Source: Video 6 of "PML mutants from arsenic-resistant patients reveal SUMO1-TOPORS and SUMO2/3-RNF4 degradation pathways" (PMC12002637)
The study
The authors put yellow fluorescent protein (YFP) fusions of the human PML protein (isoform PML-V), either wild-type or carrying one of two mutations found in leukaemia patients (A216T, L217F), into U2OS cells that lack their own PML, and compare how each form behaves with and without arsenic.

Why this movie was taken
It is one of six live-cell movies (three PML forms, untreated or treated). This one shows cells expressing YFP-L217F-PML-V in 1 μM arsenic. Single panel; green is YFP-PML, and the bright spots are PML nuclear bodies. No other marker is shown, so cell and nuclear outlines are not labelled. Images are maximum intensity projections of deconvolved stacks (5 planes, 2 μm apart), taken every 15 min over 15 h. No clock is printed. The file has 71 frames, about 46 of them distinct, so exact time per file frame is uncertain. Scale bar 5 μm.

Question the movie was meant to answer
What happens, if anything, to the number, size and brightness of L217F PML bodies over 15 h in arsenic?

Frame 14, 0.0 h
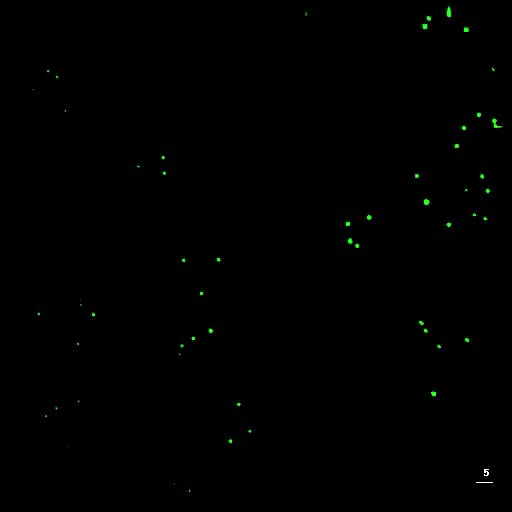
The YFP-L217F PML is already assembled into discrete nuclear bodies, so the mutation does not prevent body formation. PML is a scaffold protein: from other work, its RING, B-box and coiled-coil regions drive self-assembly into shell-like bodies, and its SUMO modification recruits partners with SUMO-binding motifs. Because these U2OS cells lack their own PML, tagged L217F has to build the bodies without wild-type PML.

Arsenic is known to engage cysteines in wild-type PML, including C213 in B-box 2. SUMOylation then rises, the ubiquitin ligase RNF4 is recruited, and PML is ubiquitinated, extracted by p97 and degraded by the proteasome. L217F lies close to C213, so the experiment asks whether this mutant still responds.

Roughly 50 bodies lie in loose clusters of about three to five, each probably one nucleus. Most are compact, around 1 μm across, and well separated. They are brighter in some clusters than others, probably because expression differs between cells, although focus could contribute. The dark surroundings suggest most detectable PML is in bodies, but display contrast could hide a diffuse pool. This is not an untreated baseline. Ten earlier 15-min steps precede it in the file, so the cells have probably had at least 2.5 h of arsenic despite the 0.0 h label. Over those steps the field's total body signal falls by less than a tenth, whereas in the companion wild-type movie it falls by more than half.

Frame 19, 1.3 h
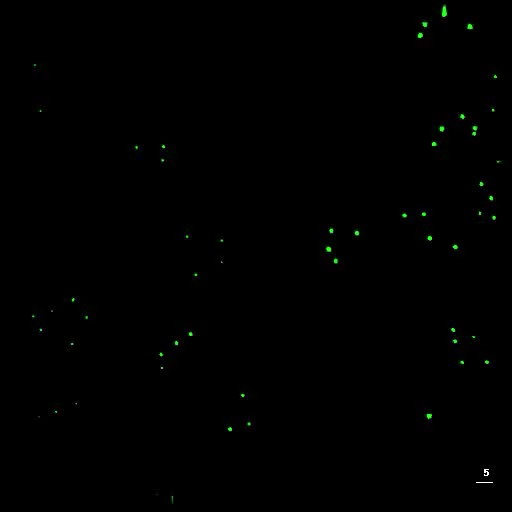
The L217F bodies persist, now after about 3.5 h of arsenic if the images are counted at 15 min: each bright cluster can be followed with its members compact and still strongly fluorescent, and the total stays around 50. Nothing indicates net loss of PML or dispersal of the bodies. This already contrasts with wild-type PML, which in the companion arsenic movie has lost roughly two thirds of its bodies and signal by the same image count. SUMOylation is invisible here, so the step at which the mutant differs is unknown.

Neighbouring bodies keep much of their arrangement while whole clusters shift or turn, which fits nuclei moving with their cells. Smaller rearrangements within clusters probably reflect nuclear rotation or deformation and local chromatin motion. One close pair comes into contact and then resolves again as two, so contact has not led to fusion. In the central-right cluster a small body appears beside larger ones and brightens; it may be growing or have separated from a neighbour, but could simply have moved into focus. The dimmest bodies come and go, so their number is unreliable.

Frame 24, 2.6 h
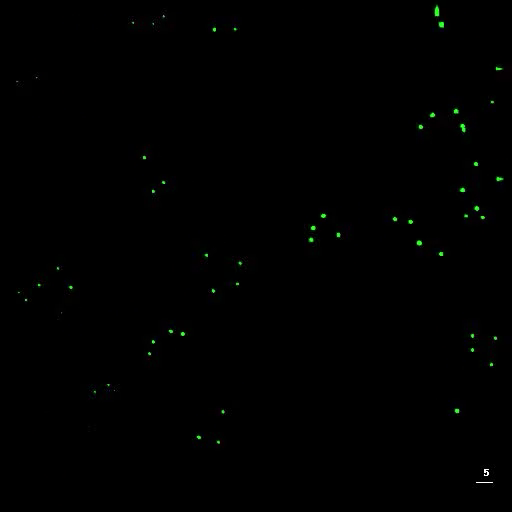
The L217F bodies still show no net loss after about 4.5 h of arsenic by image count (2.6 h on the label). The central and central-right nuclei each keep four compact, bright bodies throughout, so their PML is neither dispersing nor visibly being cleared. Nor do the bodies consolidate into fewer, larger ones. SUMOylation or RNF4 recruitment could still have begun unseen, but degradation clearly lags: wild-type PML in the companion arsenic movie is down to about a quarter of its starting bodies and signal at this image count, and elsewhere wild-type YFP-PML-V is substantially degraded by 6 h (PMC10005898).

The pair in the upper-right nucleus touches closely enough to look like one elongated body, yet two lobes are visible again at 2.6 h. Its PML shells probably stay separate, or merge only slowly. In the lower-right nucleus, two close neighbours move apart, probably as the nucleus deforms or turns.

Most changes in number come from movement: one body enters from the right margin, while others near the margins leave or probably leave. The bodies newly seen near the top probably arrived with a moving cell or came into focus; new assembly is not needed to explain them. Dim bodies on the left still flicker in and out.

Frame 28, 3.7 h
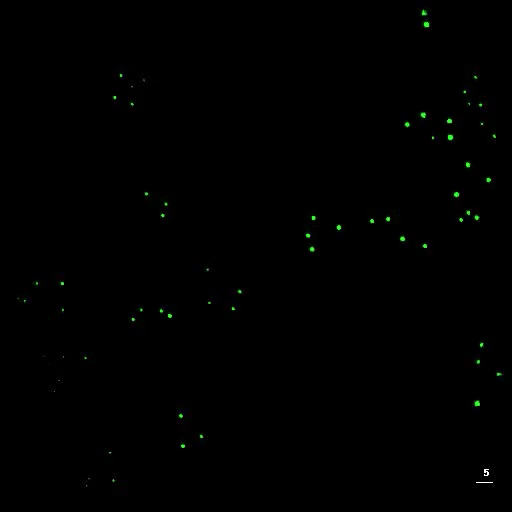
The L217F bodies still show no net loss or dispersal, after about 5 h of arsenic by image count (3.7 h on the label), but two of them now seem to have fused. In the upper-right nucleus the touching pair lost its two lobes, shortened and rounded into a single larger body. That weakens my earlier view that their shells stay separate: PML assemblies can probably merge after prolonged contact, although one body lying above the other would look similar in projection. A small body appears and brightens beside it, either newly assembling, shed from a neighbour or rising into focus.

This single merger is not general consolidation, since the two central nuclei each keep four bright bodies even as one nucleus moves toward the other. A five-body group travelling down from the top margin supports arrival with a moving cell. Another, dimmer group enters at the right, so a higher total would not mean new assembly. Dimming in the left-centre nucleus is uneven and could be focus; clearance there is unproven.

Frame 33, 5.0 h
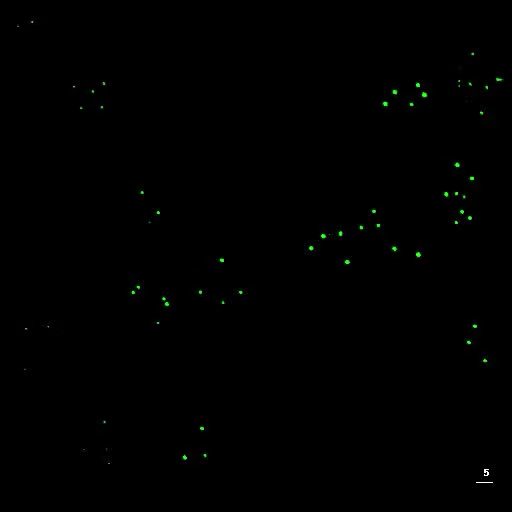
The L217F bodies still show no general loss after about 6 h of arsenic by image count (5.0 h on the label), and several nuclei gain small ones. The central-right nucleus, with four bodies until now, acquires a fifth beside an existing body by 3.9 h, and it persists and brightens. In the right-hand nuclear group, two small bodies appear in turn beside a large one and stay, while the large one looks somewhat smaller by 5.0 h. Shedding of PML from existing bodies would explain this, but no connecting neck is visible; fresh assembly or movement into focus remains possible. The central nucleus keeps its four bright bodies. A faint fifth spot appears between two of them at 4.2 to 4.5 h and a sixth in the central-right nucleus at 4.5 h, but by 5.0 h the first has dimmed and the second is undetectable, so focus clearly affects the smallest spots.

There are losses too. The brightest body of the lower-right nucleus, intact at 4.5 h, is gone at 5.0 h while its three neighbours persist. Such abrupt, isolated loss suggests movement out of the imaged depth more than gradual degradation, though rapid clearance cannot be excluded. Bodies at the left margin fade almost together after 3.9 h, more like a focus change or cells leaving. The bright top-right pair exits the field.

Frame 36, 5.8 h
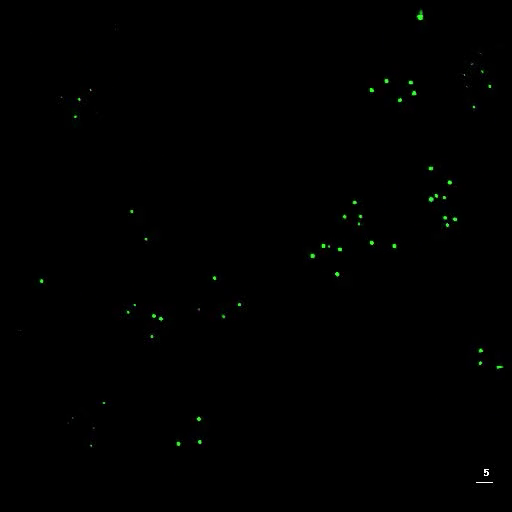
The L217F bodies still show no general clearance after about 7 h of arsenic by image count (5.8 h on the label), and the trend in several nuclei is toward additional small bodies. In the central nucleus the small fifth body, first glimpsed at 4.2 to 4.5 h and nearly lost at 5.0 h, brightens steadily between two large bodies and persists. In the central-right nucleus the sixth, also glimpsed at 4.5 h and then lost, returns beside an existing body by 5.3 h and stays. Their persistence now argues for real bodies, while their earlier dimming shows that depth changes their brightness. The central one emerges a couple of micrometres from its neighbours with no visible neck, which fits fresh assembly from diffuse PML or movement into focus at least as well as shedding; none is excluded.

In the right-hand nuclear group, all eight bodies persist, and one small body moves closer to its large neighbour without fusing. The lost lower-right body has not returned, but its three neighbours remain. Dimming in the far upper-right group is probably partly focus. Bright bodies appearing at the left and top probably arrived with moving cells.

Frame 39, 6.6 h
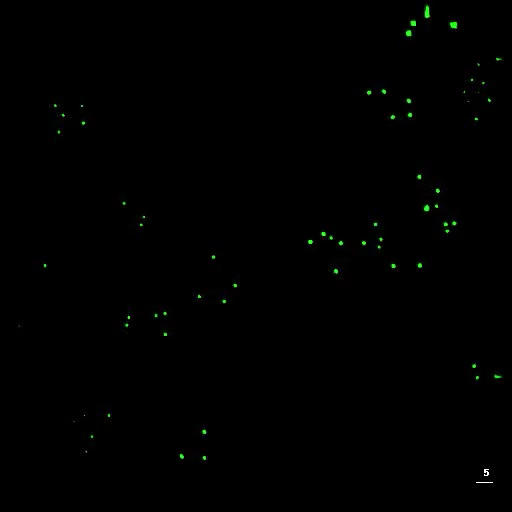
A second pair of L217F bodies now appears to fuse, this time in the right-hand nuclear group: the small body that had approached its large neighbour forms a two-lobed shape with it by 6.3 h, then a single larger, rounder body by 6.6 h, leaving seven bodies in the group. Passing through a joined shape before rounding favours real coalescence over chance overlap, though projection cannot exclude overlap. It suggests that mutant PML assemblies stay mobile enough to remodel within tens of minutes. If the small body was shed earlier, this would be recapture.

Fusion remains local. The central nucleus keeps five bodies, its newest growing brighter without joining either neighbour, so PML is probably still being added there; the central-right nucleus keeps six while moving and turning.

General clearance is still absent. Faint bodies in several left-hand nuclei brighten again, supporting focus rather than degradation as the cause of their earlier dimming. The very bright bodies at the top probably belong to an arriving cell.

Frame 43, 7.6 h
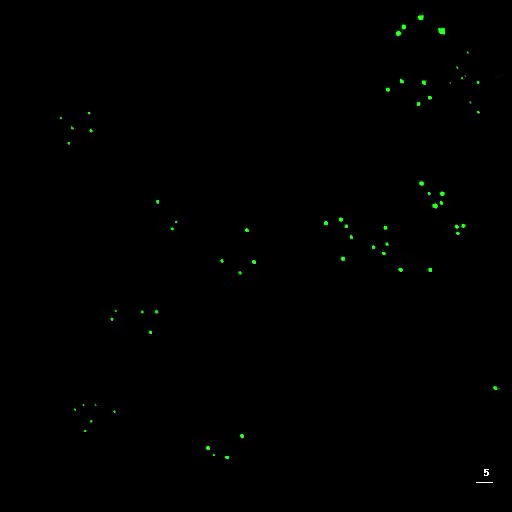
The L217F bodies are still being added to rather than cleared at about 7.6 h of arsenic. In the right-hand nuclear group a small body appears faintly at 7.1 h in a gap between established bodies and is clearly brighter by 7.6 h, restoring the count to eight. It emerges apart from its neighbours with no visible neck, so growth from diffuse PML is probable, though a rise into focus could look the same. The previously fused body has not split. Another small body, seen only at 7.6 h, lies between two of the three in the bottom nucleus; its persistence is untested.

The central nucleus keeps five bright bodies and the central-right nucleus six, so visible scaffold outlasts several hours of arsenic there. The lower-right nucleus drops to one body as it drifts to the field margin, which looks like exit. Bodies in the upper-left nucleus dim and then recover, again suggesting focus. An isolated body near the left margin fades by 7.1 h and does not return; focus loss is likely, clearance possible.

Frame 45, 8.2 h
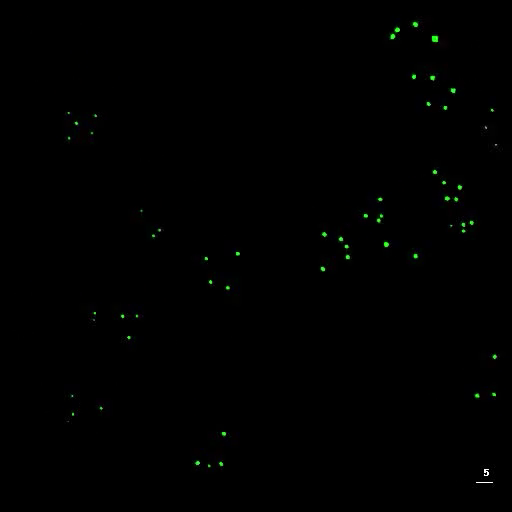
The L217F bodies still survive about 8.2 h of arsenic, and the small recent ones continue to gain PML. In the bottom nucleus, the body first seen at 7.6 h persists and brightens slightly, which favours real growth over flicker. The right-hand nuclear group gains a ninth body, faint at 7.9 h and a little stronger by 8.2 h; without a visible neck, fresh assembly or a rise into focus fits better than shedding. In the same group, a small body brightens while a large one nearby shrinks, so PML may be redistributing between them, though a change in depth could mimic this.

The central nucleus keeps its five bodies and the central-right nucleus its six. Two of the six now touch, with both lobes visible, so they have not fused.

Two more bodies appear in the lower-right nucleus, supporting its earlier loss as drift past the margin. The dim upper-right group thins as it moves toward the edge. The lower-left nucleus also loses faint bodies; focus is likely, but clearance remains possible.

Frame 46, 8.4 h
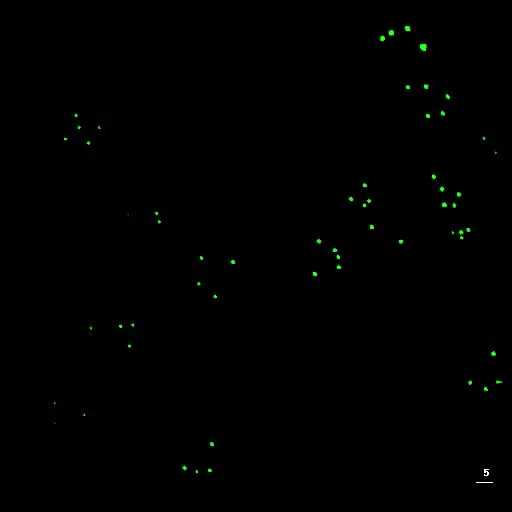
The L217F bodies continue to hold their PML at about 8.4 h of arsenic, with little change in the well-tracked nuclei. The central nucleus keeps five bodies and the central-right nucleus six, even as both shift by a few micrometres. In the latter, the touching pair separates into two distinct bodies, so this contact did not lead to fusion; brief contact, or overlap in depth, is evidently not enough.

The right-hand nuclear group keeps all nine bodies. Its newest is brighter again, which favours continued PML recruitment over flicker, although a rise in focus is still possible. The small body in the bottom nucleus also persists.

The lower-right nucleus shows a fourth body as it moves inward, further supporting its earlier losses as drift past the margin. Dimming is confined to already faint bodies in the lower-left, left-centre and upper-right nuclei. Focus or movement is the likelier cause, but local clearance cannot be excluded, particularly in the lower-left nucleus, where the decline continues.

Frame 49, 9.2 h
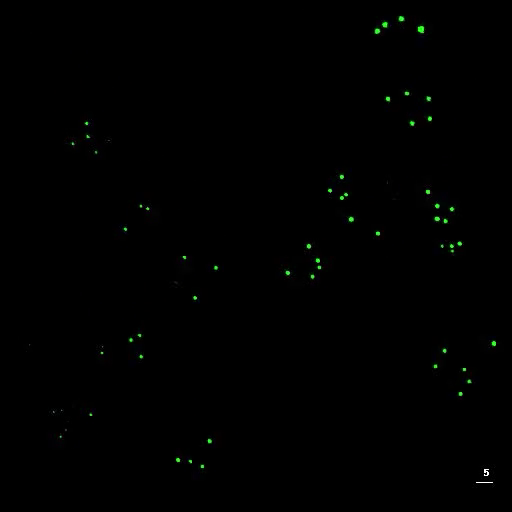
The L217F bodies still hold their PML at about 9.2 h of arsenic. The central nucleus keeps five, the central-right six and the right-hand nuclear group nine, including its newest small body, while these nuclei shift by several micrometres. Coordinated displacement with little change in brightness fits migrating cells carrying stable bodies. The small late body in the bottom nucleus also persists.

The clearest loss is in the left-centre nucleus: one of four bodies dims by 8.9 h and is barely a smear by 9.2 h, while its three neighbours stay bright. That could be selective clearance or a tilt taking it out of focus. Focus is plausible, because the lower-left nucleus, which I had singled out as possibly clearing, regains faint bodies and two brighten, and a dim body in the nucleus above left-centre also recovers.

The lower-right nucleus shows a fifth body as it moves further inward, and another enters from the margin, probably in a separate cell. The dim far upper-right pair disappears, probably by leaving the field.

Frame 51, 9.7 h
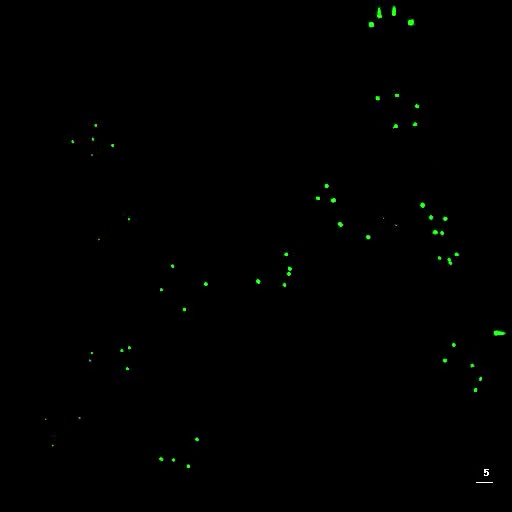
The L217F bodies still persist at about 9.7 h of arsenic, and a third pair appears to fuse. In the central-right nucleus, the pair that touched at 8.2 h and separated again becomes one slightly larger body by 9.5 h. That body stays single and round at 9.7 h, so the count drops from six to five without PML obviously being cleared. One partner is the small sixth body that appeared beside its neighbour by 5.3 h, so, as in the right-hand group, an established body seems to take in a small recent one. This probably reflects coalescence of mobile scaffold, but one body lying above the other could look the same.

The left-centre nucleus regains its fourth body, which is distinct by 9.5 h and stays. Its fading at 9.2 h was therefore probably loss of focus, not the selective clearance I considered. In the upper-left nucleus one body brightens as another dims, which fits a tilting nucleus.

The central nucleus keeps five bodies as it moves several micrometres, the right-hand group keeps nine, and the bottom nucleus keeps four. Fading in the lower-left nucleus and the one above left-centre, which also loses a body, is unexplained; focus is likelier, but clearance remains possible.

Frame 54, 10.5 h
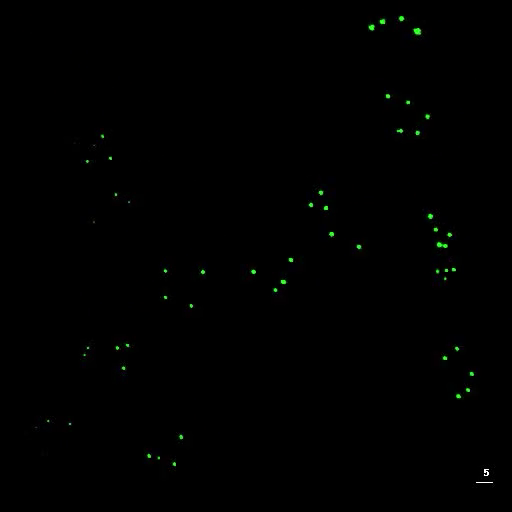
The L217F bodies still persist at about 10.5 h of arsenic, and a fourth pair appears to fuse, this time in the central nucleus. Two close neighbours touch by 10.3 h and form one slightly elongated body by 10.5 h, taking the count from five to four. One partner is again a small recent body, the fifth that brightened from 5.0 h, so mergers repeatedly join a new body to its established neighbour. The merged body shows about a third less signal than the touching pair did. A projection would lose signal that way on fusion or overlap, so PML conservation cannot be judged, and overlap in depth remains possible.

Contact again has mixed outcomes: in the right-hand group a touching pair separates, leaving nine bodies, while another pair moves into close contact but remains two-lobed. The central-right nucleus keeps its single merged body, strengthening that earlier fusion. In the upper-right five-body nucleus, one body gains a small side lobe, which could be budding, capture or overlap.

The nucleus above left-centre regains a body and some lower-left bodies brighten, favouring focus over clearance. Two bodies in the upper-left nucleus nearly vanish while another brightens, fitting tilt. An already faint pair beside the central-right nucleus disappears; clearance there cannot be excluded.

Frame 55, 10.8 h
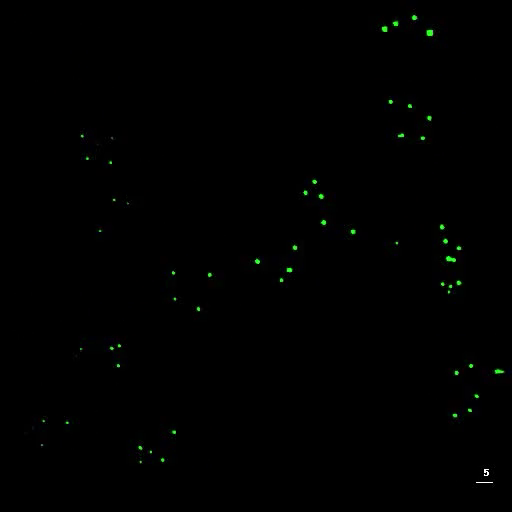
The L217F bodies still hold their PML at about 10.8 h of arsenic. The central nucleus keeps four bodies, and its recently merged one remains single and compact as the nucleus moves, making fusion more likely than chance overlap. The central-right nucleus keeps its five.

In the right-hand group, all nine persist. Its close pair is now joined more broadly but still has two lobes, so fusion may be starting without being complete. The side lobe in the upper-right five-body nucleus also persists, which argues against brief overlap but does not separate budding from capture.

A small body reappears beside the central-right nucleus, where a faint pair had vanished. Focus loss therefore becomes likelier than clearance for at least one of them. One nearly lost upper-left body also recovers as a neighbour dims, again fitting tilt. The bottom nucleus gains a small fifth body, either newly assembled or risen into focus; its persistence is untested. PML signal entering at the right margin probably belongs to an arriving cell.

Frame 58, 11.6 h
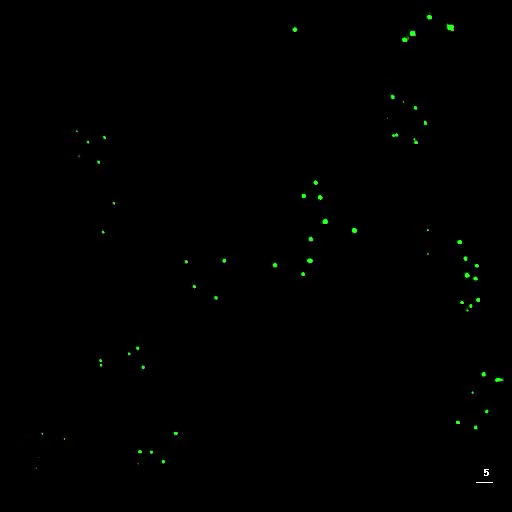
The L217F bodies still hold their PML at about 11.6 h of arsenic, while contacts and small additions continue. In the right-hand group, the broadly joined pair separates into two bodies and all nine remain, so my suggestion that fusion was starting there was wrong. The central nucleus keeps four bodies and the central-right nucleus five, so both earlier mergers hold.

In the upper-right five-body nucleus, the side lobe grows to nearly match its partner as that partner shrinks. This fits PML dividing between them, by fission or two bodies separating, though tilt could look similar. Another body gains a small satellite by 11.1 h that persists, and two faint spots appear.

The faint pair beside the central-right nucleus is visible again, so its disappearance was probably loss of focus, not clearance. In the bottom nucleus, the 7.6 h body has grown, but the newest nearly vanishes. Far lower-left bodies dim after 11.1 h; focus or clearance remains possible.

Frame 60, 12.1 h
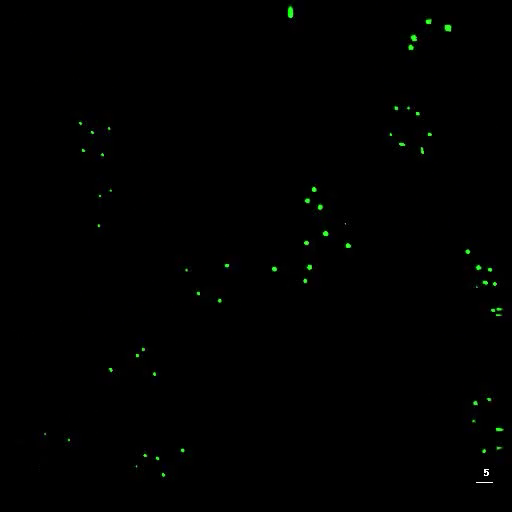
The L217F bodies still hold their PML at about 12.1 h of arsenic, while some close pairs rejoin. In the upper-right nucleus, the partners I read as dividing form one elongated body by 11.8 h and remain so at 12.1 h, which weakens fission: they may have recoalesced, or simply overlap. Its satellite stays attached or very close to its neighbour, and both faint spots brighten, fitting PML recruitment or a rise into focus. In the lower-left nucleus, a stacked pair becomes one slightly irregular body by 12.1 h, too recent to call fusion.

The central nucleus keeps four bodies and the central-right five. The bottom nucleus's newest body regains signal, so its near-loss was not clearance. Dim upper-left bodies recover too, although two far lower-left spots vanish, where clearance remains possible.

The right-hand group now shows eight bright bodies as it reaches the margin; the ninth probably left the field or overlaps a neighbour. A faint spot beside it may belong to the dim neighbouring pair, which was moving toward this group.

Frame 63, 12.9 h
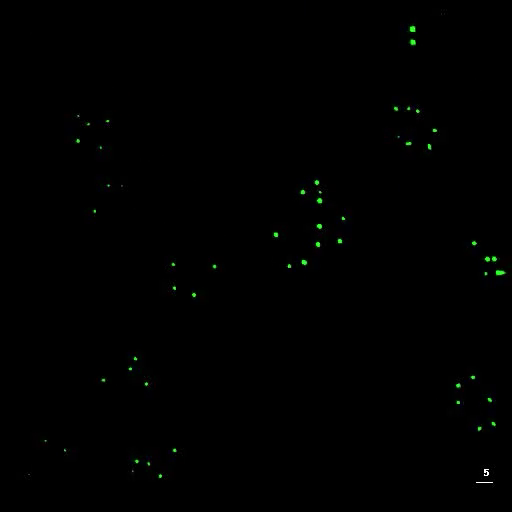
The L217F bodies still hold their PML at about 12.9 h of arsenic. The central and central-right nuclei keep all nine bright bodies while adding smaller ones. One appears faintly at 12.4 h between established bodies, with no visible neck, and strengthens by 12.9 h; a faint spot nearby brightens steadily over the interval. Scaffold recruitment is probable, though a rise into focus could contribute.

In the upper-right nucleus, the rejoined pair remains a single elongated body and shortens slightly, which weakly favours recoalescence. The satellite pair looks like one compact body at 12.4 h but is elongated again at 12.9 h, so it too may be merging or turning. Another body there dims, unexplained but isolated. The lower-left merged body also stays single, strengthening fusion.

A faint spot reappears in the far lower-left, so clearance does not explain all the losses there. The lower-right nucleus moves inward with its six bodies intact. By contrast, the right-hand group loses bodies at the margin and the top-right group loses two at the top, consistent with exit. The faint right-hand spot travels with its group and brightens, so it is more likely a member than a neighbour.

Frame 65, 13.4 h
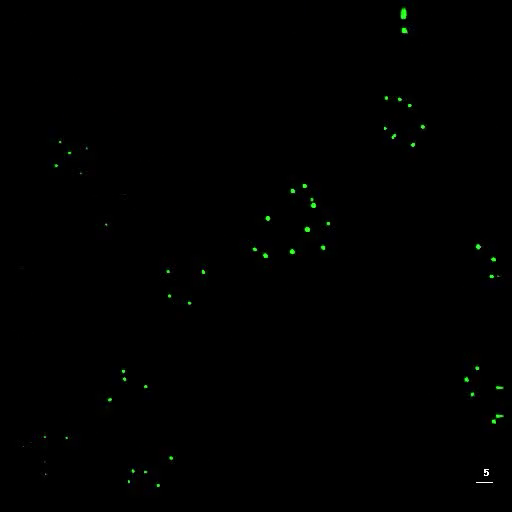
The L217F bodies still hold their PML at about 13.4 h of arsenic, and several small ones gain signal. The central and central-right nuclei keep all 11 bodies as they shift. Their newest body brightens again and now touches a large neighbour without visibly fusing. In the bottom nucleus, the faint newest body strengthens steadily, restoring five; recruitment is probable, with focus still possible.

In the upper-right nucleus, the satellite and its neighbour become one compact, round body by 13.2 h and remain so at 13.4 h, which fits capture of a small body by a larger one, although overlap in depth is possible. The pair I read as recoalescing shows two lobes again, so its fusion is unproven. The faintest body brightens, so its low signal did not signify clearance.

The far lower-left nucleus regains faint spots, making focus loss likelier there. By contrast, the nucleus above left-centre abruptly loses two dim bodies by 13.2 h and its third fades; focus is likely, but clearance remains possible. The right-hand group continues to exit, and the lower-right nucleus reverses toward the margin with six bodies.

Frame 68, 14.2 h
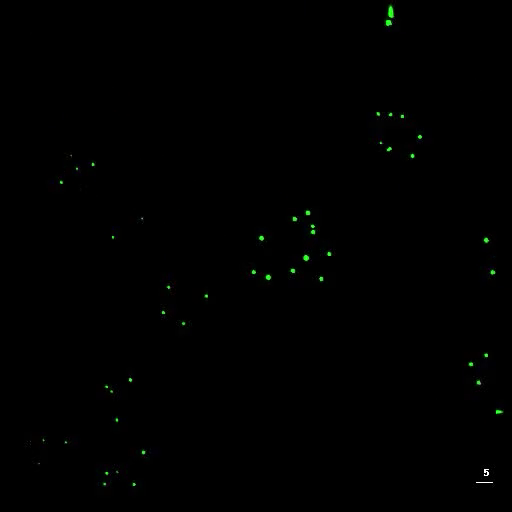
The L217F bodies still hold their PML at about 14.2 h of arsenic, so near the end of the recording there is no sign of the general clearance expected if wild-type-like degradation were proceeding. The central and central-right nuclei keep all 11 bodies. Their newest body separates slightly from its large neighbour and approaches it again without fusing; it grows as that neighbour shrinks, until they are similar in size. PML may be redistributing between the two, although opposite changes in depth could look the same.

The nucleus above left-centre regains two spots at 13.7 h, one of them still faintly visible at 14.2 h, so its abrupt losses were probably focus rather than the clearance I left open. The left-centre nucleus likewise keeps four bodies after one briefly dims. In the upper-right nucleus the captured satellite and its neighbour stay one compact body, strengthening that merger, while the two-lobed pair becomes more compact but stays irregular, so its fusion is unproven.

A small bottom body and a far lower-left spot fade, unexplained. The right-hand nuclei lose bodies only as they reach the margin, consistent with exit.

